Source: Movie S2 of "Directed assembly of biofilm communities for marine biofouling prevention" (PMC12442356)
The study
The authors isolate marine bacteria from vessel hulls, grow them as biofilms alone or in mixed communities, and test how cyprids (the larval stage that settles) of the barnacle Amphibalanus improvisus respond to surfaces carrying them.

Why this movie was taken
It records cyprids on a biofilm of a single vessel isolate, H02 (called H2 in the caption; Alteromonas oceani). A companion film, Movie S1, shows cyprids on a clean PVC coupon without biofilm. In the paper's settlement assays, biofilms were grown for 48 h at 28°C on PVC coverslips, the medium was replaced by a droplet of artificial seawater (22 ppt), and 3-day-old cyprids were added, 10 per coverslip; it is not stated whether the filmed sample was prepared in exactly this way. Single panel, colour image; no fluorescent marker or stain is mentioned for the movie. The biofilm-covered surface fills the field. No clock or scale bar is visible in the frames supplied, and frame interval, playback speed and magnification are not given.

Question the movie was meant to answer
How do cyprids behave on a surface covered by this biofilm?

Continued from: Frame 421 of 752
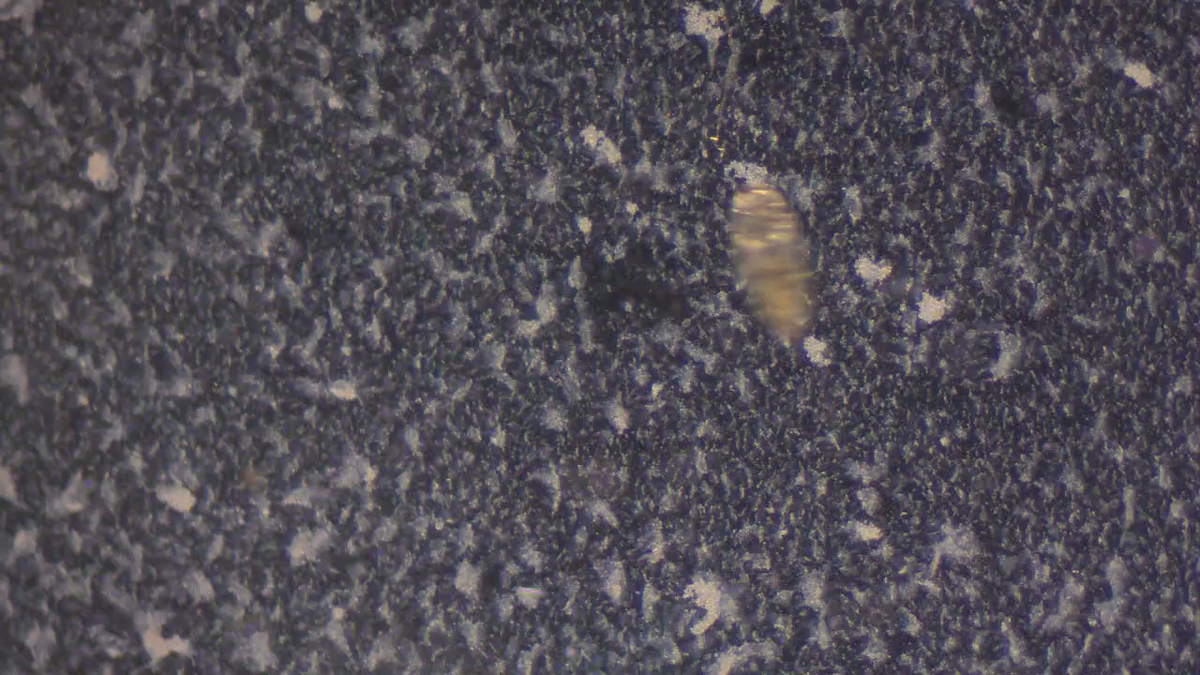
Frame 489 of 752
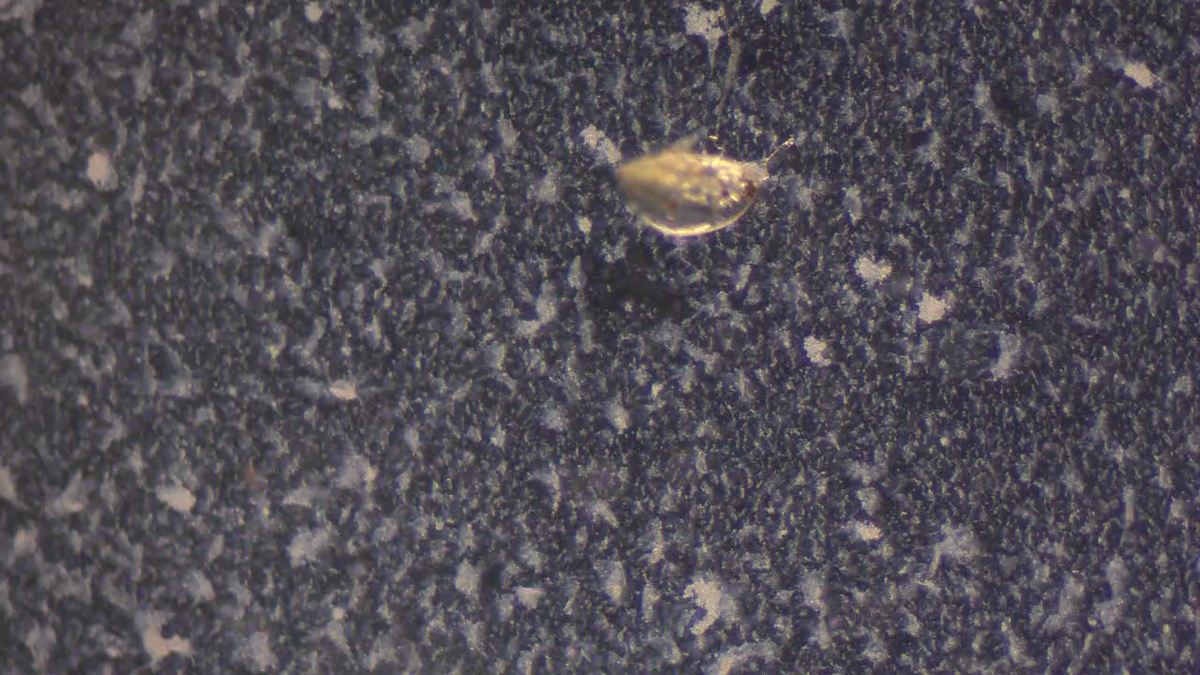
The cyprid upends itself on its antennules and swings over to the other side, without losing its hold. After little displacement, the thoracic limbs project from the ventral side as a bundle, fan out and fold in, yet the front advances only slightly. A slender antennule then comes into view, and its tip stays close to one spot while the body rocks beside it.

Late in the interval the rear swings out to one side, the carapace shrinks in view to about three-fifths of its length and becomes almost round, and the rear then comes down on the opposite side. The larva has therefore probably stood nearly upright on its front end and toppled over it. The antennule is hidden at the steepest moment, but afterwards its tip lies within about a tenth of a body length of where it was, strong evidence for a front-end tether and against release after frame 421.

Limb setae show as the tilt begins, so thrust against the tether could lift the rear, with the antennule muscles helping. The antennule is acting as a flexible hinge, probably held by temporary adhesive, although snagging in the matrix remains possible. In other cyprids such movement around an attached front marks inspection (PMC5378130), so probing is likelier than a struggle to get free, though neither is proved.

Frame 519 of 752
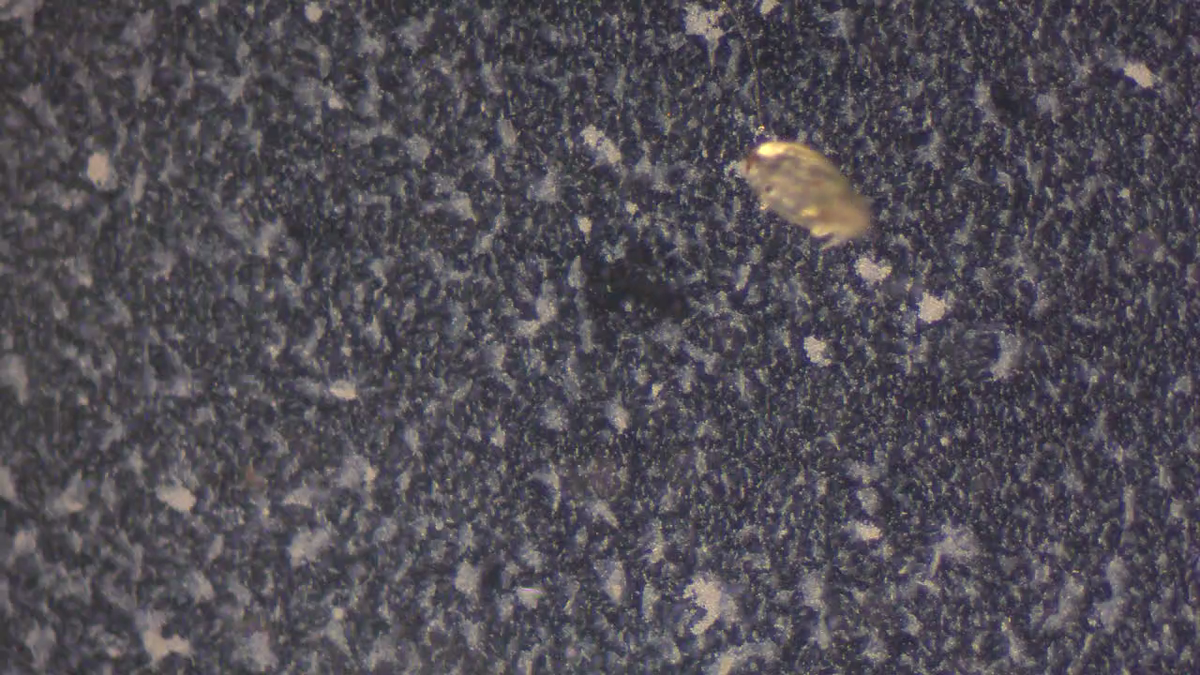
The cyprid turns about its front end twice, slowly at first and then in a near reversal, but it still does not leave. The rear first swings through roughly a right angle while the extended antennule's tip stays fixed beside the same clumps, extending the case for an attached hinge. The thoracic limbs project as a bundle near the rear through much of this turn and shift the front only slightly, as expected if they push against a tether.

The limbs then drop from view, probably folding in, and the antennule is hidden too. The body shortens to about two-thirds of its length and the front abruptly faces almost the opposite way, as if the larva has again tipped up and over its front end, with blurred setae at the rear suggesting a fresh kick. The front moves only about a quarter of a body length, so the tether probably persists, though release and re-contact are possible.

A fine strand hanging from a biofilm clump is pushed aside during this interval: its free, bright-tipped end finishes about a third of a body length from where it lay. It shifts while the rear and the beating limbs sweep across it, with the antennule tip held well away, so contact with the limbs or their wake is the likely cause. This does not support the strand being what holds the larva.

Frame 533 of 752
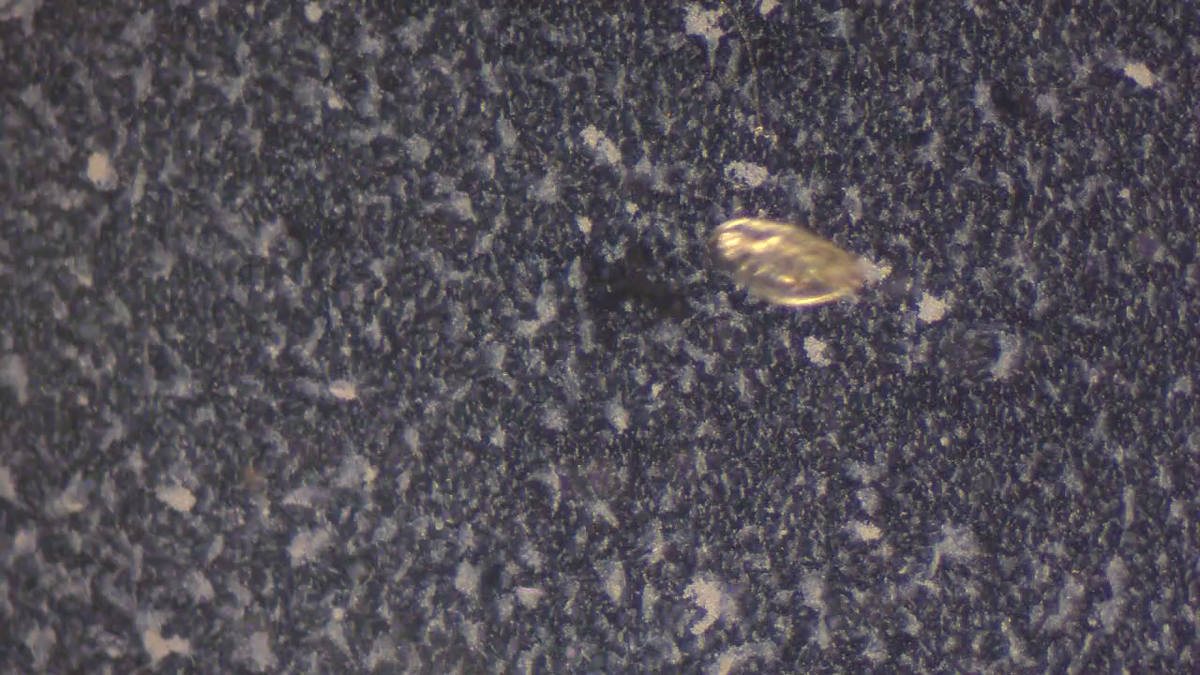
The cyprid shifts sideways and slightly backward across the biofilm, so its front-end tether has probably slackened, released or moved to a new contact. The thoracic limb setae still project near the rear at first, then drop from view as the body rolls and slides. Its rear swings out and returns, whereas the front backs off a neighbouring clump and ends more than half a body length away, with most of that shift coming late. This is a larger front displacement than in the recent pivots around a fixed antennule. No antennule is resolved, so a long, flexible hold hidden beneath the carapace remains possible.

Limb strokes probably supply the push, though none is seen during the late shift. The uncovered clump and the fine strand beyond it stay in place, which weakens the idea that this strand was holding the larva. The larva stays over the mat, neither cemented nor clearly gone; repositioning and failed escape remain equally plausible.

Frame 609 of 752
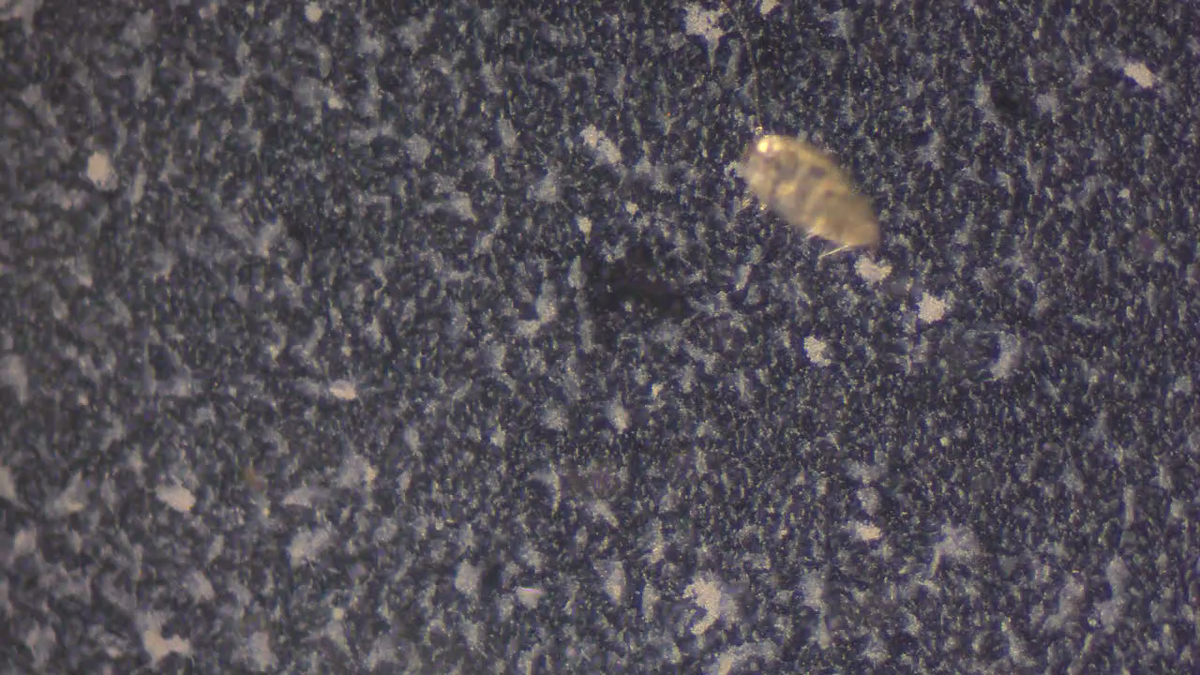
The cyprid repositions, rests, then surges forward with its thoracic limbs out, so it is still active and uncemented. It first rolls and swings its rear out and back through more than half a body length, while the front also shifts, so this is not a clean pivot. Midway the carapace shortens in view to about three-quarters and its rear blurs, suggesting another head-down tilt, and thin flecks beside the front are probably the antennules reaching out. It then lies nearly still. Next it slides backward by about a fifth of a body length, with a short projection, probably an antennule, at the front; that could be a push-off or recoil against a held tip.

In the last, fast phase the whole body advances by roughly a third of its length and partly covers the clump ahead. Setae project near the rear, fitting a power stroke. Front and rear move by similar amounts, so the tether has probably released or slackened. The carapace is soft while the setae stay fairly sharp, suggesting that it is tilted or lifted as well as moving.

The front now meets the end of the fine strand, which has not moved, so a chance overlap is likelier than a snag.

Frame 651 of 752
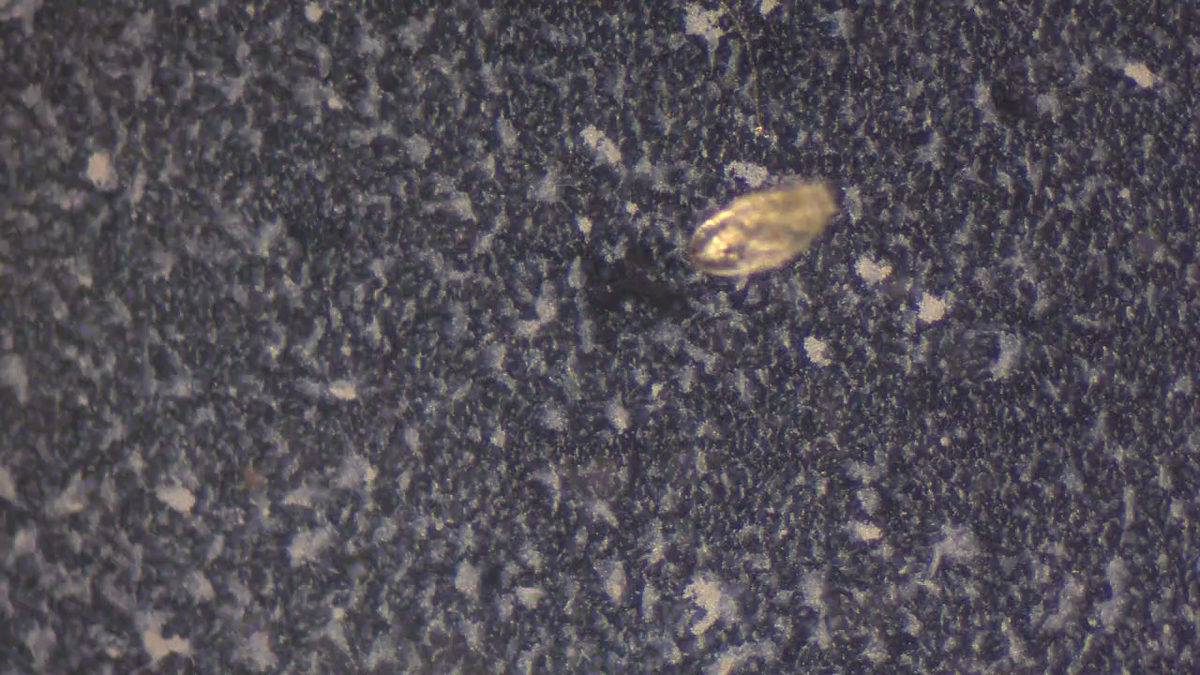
The cyprid breaks away from its last spot but stays close to the biofilm, shuttling back and forth. In a fast turn, the front swings about two-thirds of a body length while a bundle of setae streams straight behind the rear, as expected at the end of a thoracic limb power stroke. The larva then shifts backward by about a third of its length, possibly recoiling on a new or flexible hold, or simply drifting back.

Smaller advances and retreats follow, with the limbs mostly out of view. A short antennule shows twice at the front, but its tip shifts by about a quarter of a body length, so the antennule is probably reaching or re-gripping, not acting as a fixed hinge. Overall the front moves farther than the rear, the reverse of the earlier pivots.

The fine strand and its bright end stay put as the larva moves away, further evidence that they only overlapped at frame 609. The uncovered clump also persists. Neither cementing nor departure is seen.

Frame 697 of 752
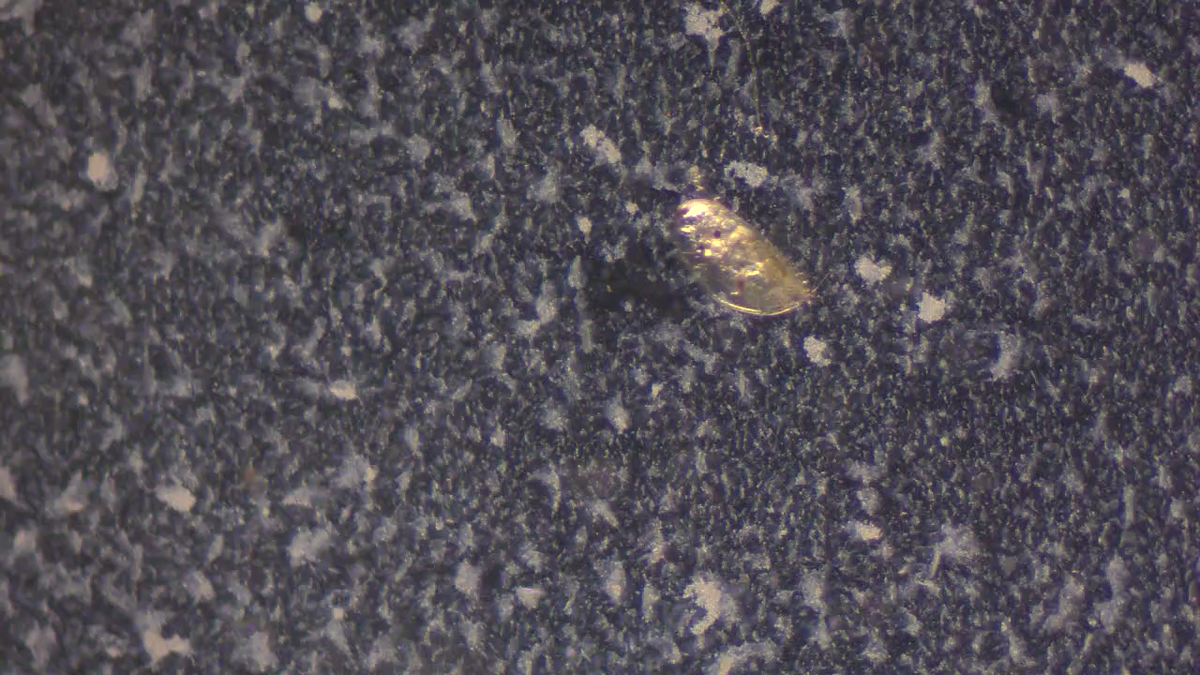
The cyprid drops out of its tilted posture and stays on the spot, turning its front from side to side as if probing rather than swimming off. An early turn brings the blurred rear into focus, probably as it lowers toward the biofilm, and an antennule reaches forward. The larva then creeps ahead by about a quarter of its length, its reddish mid-body spot in view.

It next rolls to show a deeper flank with a single eye spot, while the front swings about a third of a body length one way and then back beyond its start. The mid-body barely moves, so this is not the earlier pivot around a fixed antennule tip. Changing antennule grips, small limb strokes or both could produce it. Pale projections, probably the antennules, first lie out to one side of the front and end up just ahead of it, as if the larva turns its front toward where they reach; they are out of focus, so their contacts cannot be followed.

By the end, a short antennule points ahead and fine setae fringe the rear, without a clear power stroke. This fits close inspection somewhat better than escape, though a weak or intermittent tether remains possible. The larva is neither cemented nor gone.

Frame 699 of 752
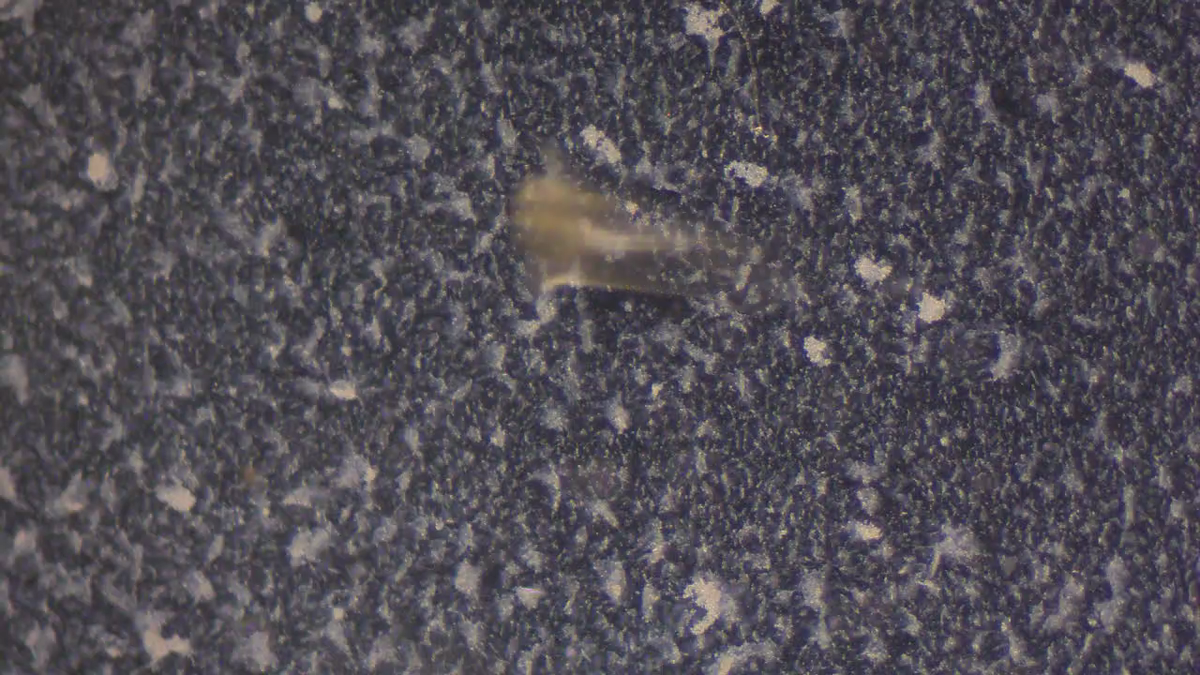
The cyprid bolts sideways by about a body length in just two frames, so its front-end hold has very probably released. Earlier tethered kicks swung the rear around an almost fixed front, but here the front also leaves its spot and the smear runs nearly straight instead of curving around an anchor. Power strokes of the thoracic limbs are the likely motor, since antennule walking could hardly produce such a jump from near rest. No limbs are resolved; a faint projection beside the body could be limbs or an antennule.

The carapace is a soft, shortened blur while the biofilm stays sharp, which fits lift-off or tilting, although fast motion alone could cause it. The clumps around its former spot remain in place, so the release did not visibly tear the mat.

An abrupt break does not count against the probing at frame 697: cyprids watched at high speed on other surfaces also let go by force, twisting or peeling the disc off with no gentler release (PMC3708932). The larva has not cemented here and is still in view, so rejection of the site is not yet shown.

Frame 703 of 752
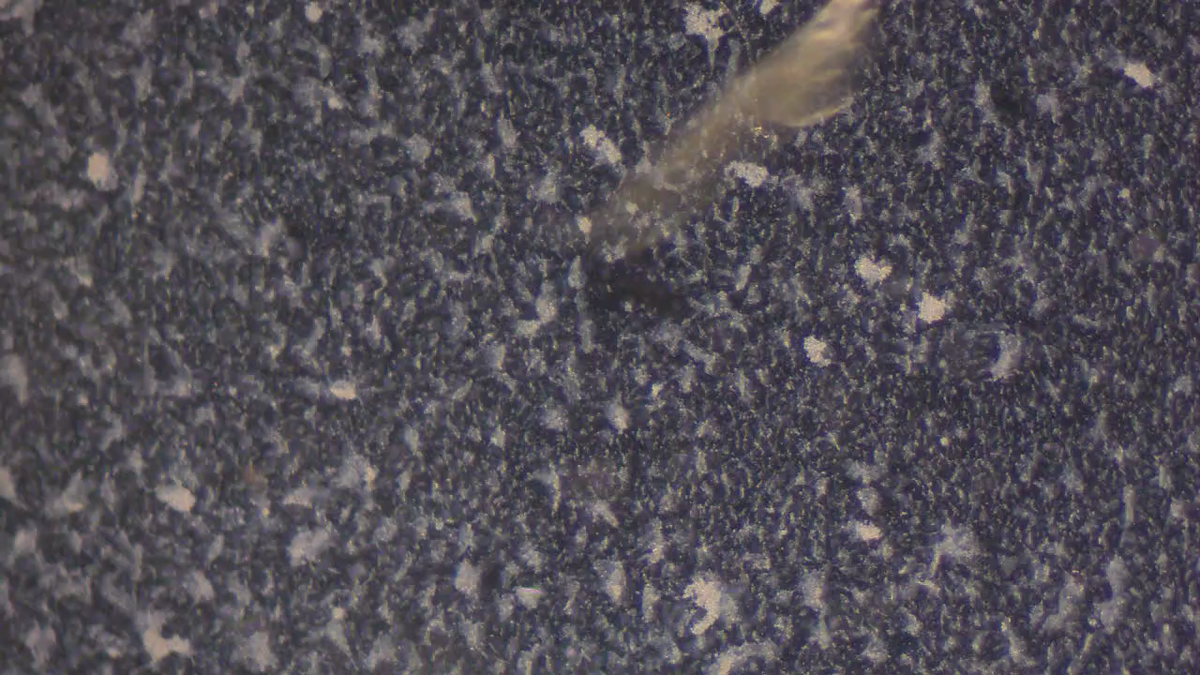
The cyprid turns from its first dart and bolts away obliquely, now almost certainly free of the biofilm and probably swimming. It first appears as a short, deep, unfocused shape with thin projections at both ends, consistent with a tilted or rolling body above the mat, though these could be setae or antennules. It then streaks more than a body length until part of it crosses the field edge. The smear runs nearly straight, without an anchor to circle, strengthening the case for release at frame 699. Thoracic limb strokes are the likely motor, though no stroke is resolved.

Biofilm clumps and the fine strand stay put as the larva crosses them, so the strand was not dragged along at release. The dark patch remains unchanged at the place it left, as expected of locally thin biofilm. The larva has left this spot uncemented, as expected if it rejected the site or finally broke free, but it could return.

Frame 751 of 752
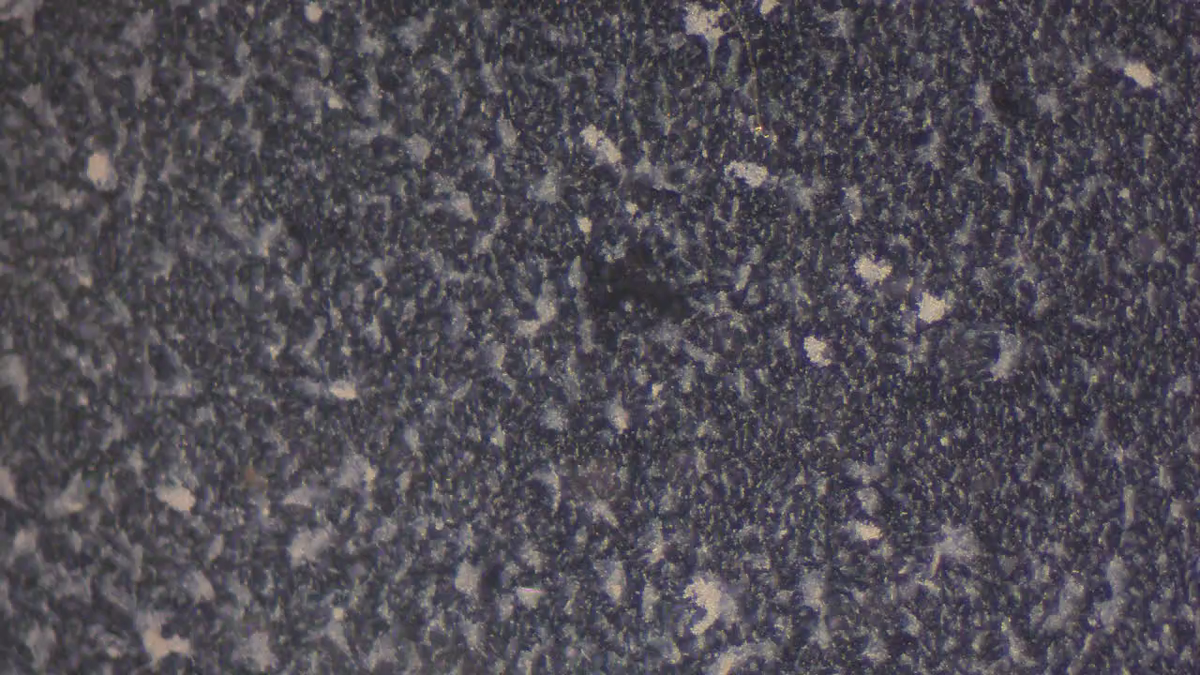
The cyprid stops briefly at the edge of the field, then leaves it without settling. After its streak, the rear half of the body stays in view and almost motionless for a few frames, with the carapace, droplets and reddish spot back in focus together with the biofilm. The larva was therefore probably at or close to the mat again, though its front lay outside the field, so any new antennule contact cannot be seen. It is then gone by the next view, too fast for walking, and does not reappear; fast thoracic-limb swimming is the likely means of exit. In barnacle cyprids generally, temporary adhesion allows a larva to inspect a surface and leave. This departure fits rejection of the first spot, but also escape from a sticky matrix, and a move to another part of the same mat is just as possible. Whether it settled elsewhere is unknown.

The *Alteromonas* mat stays in place, with its clumps and fine strand unchanged. The dark patch also persists with no larva over it. Locally thin or missing biofilm is most likely, although its origin is not shown. Any temporary adhesive left behind would probably be invisible without staining.

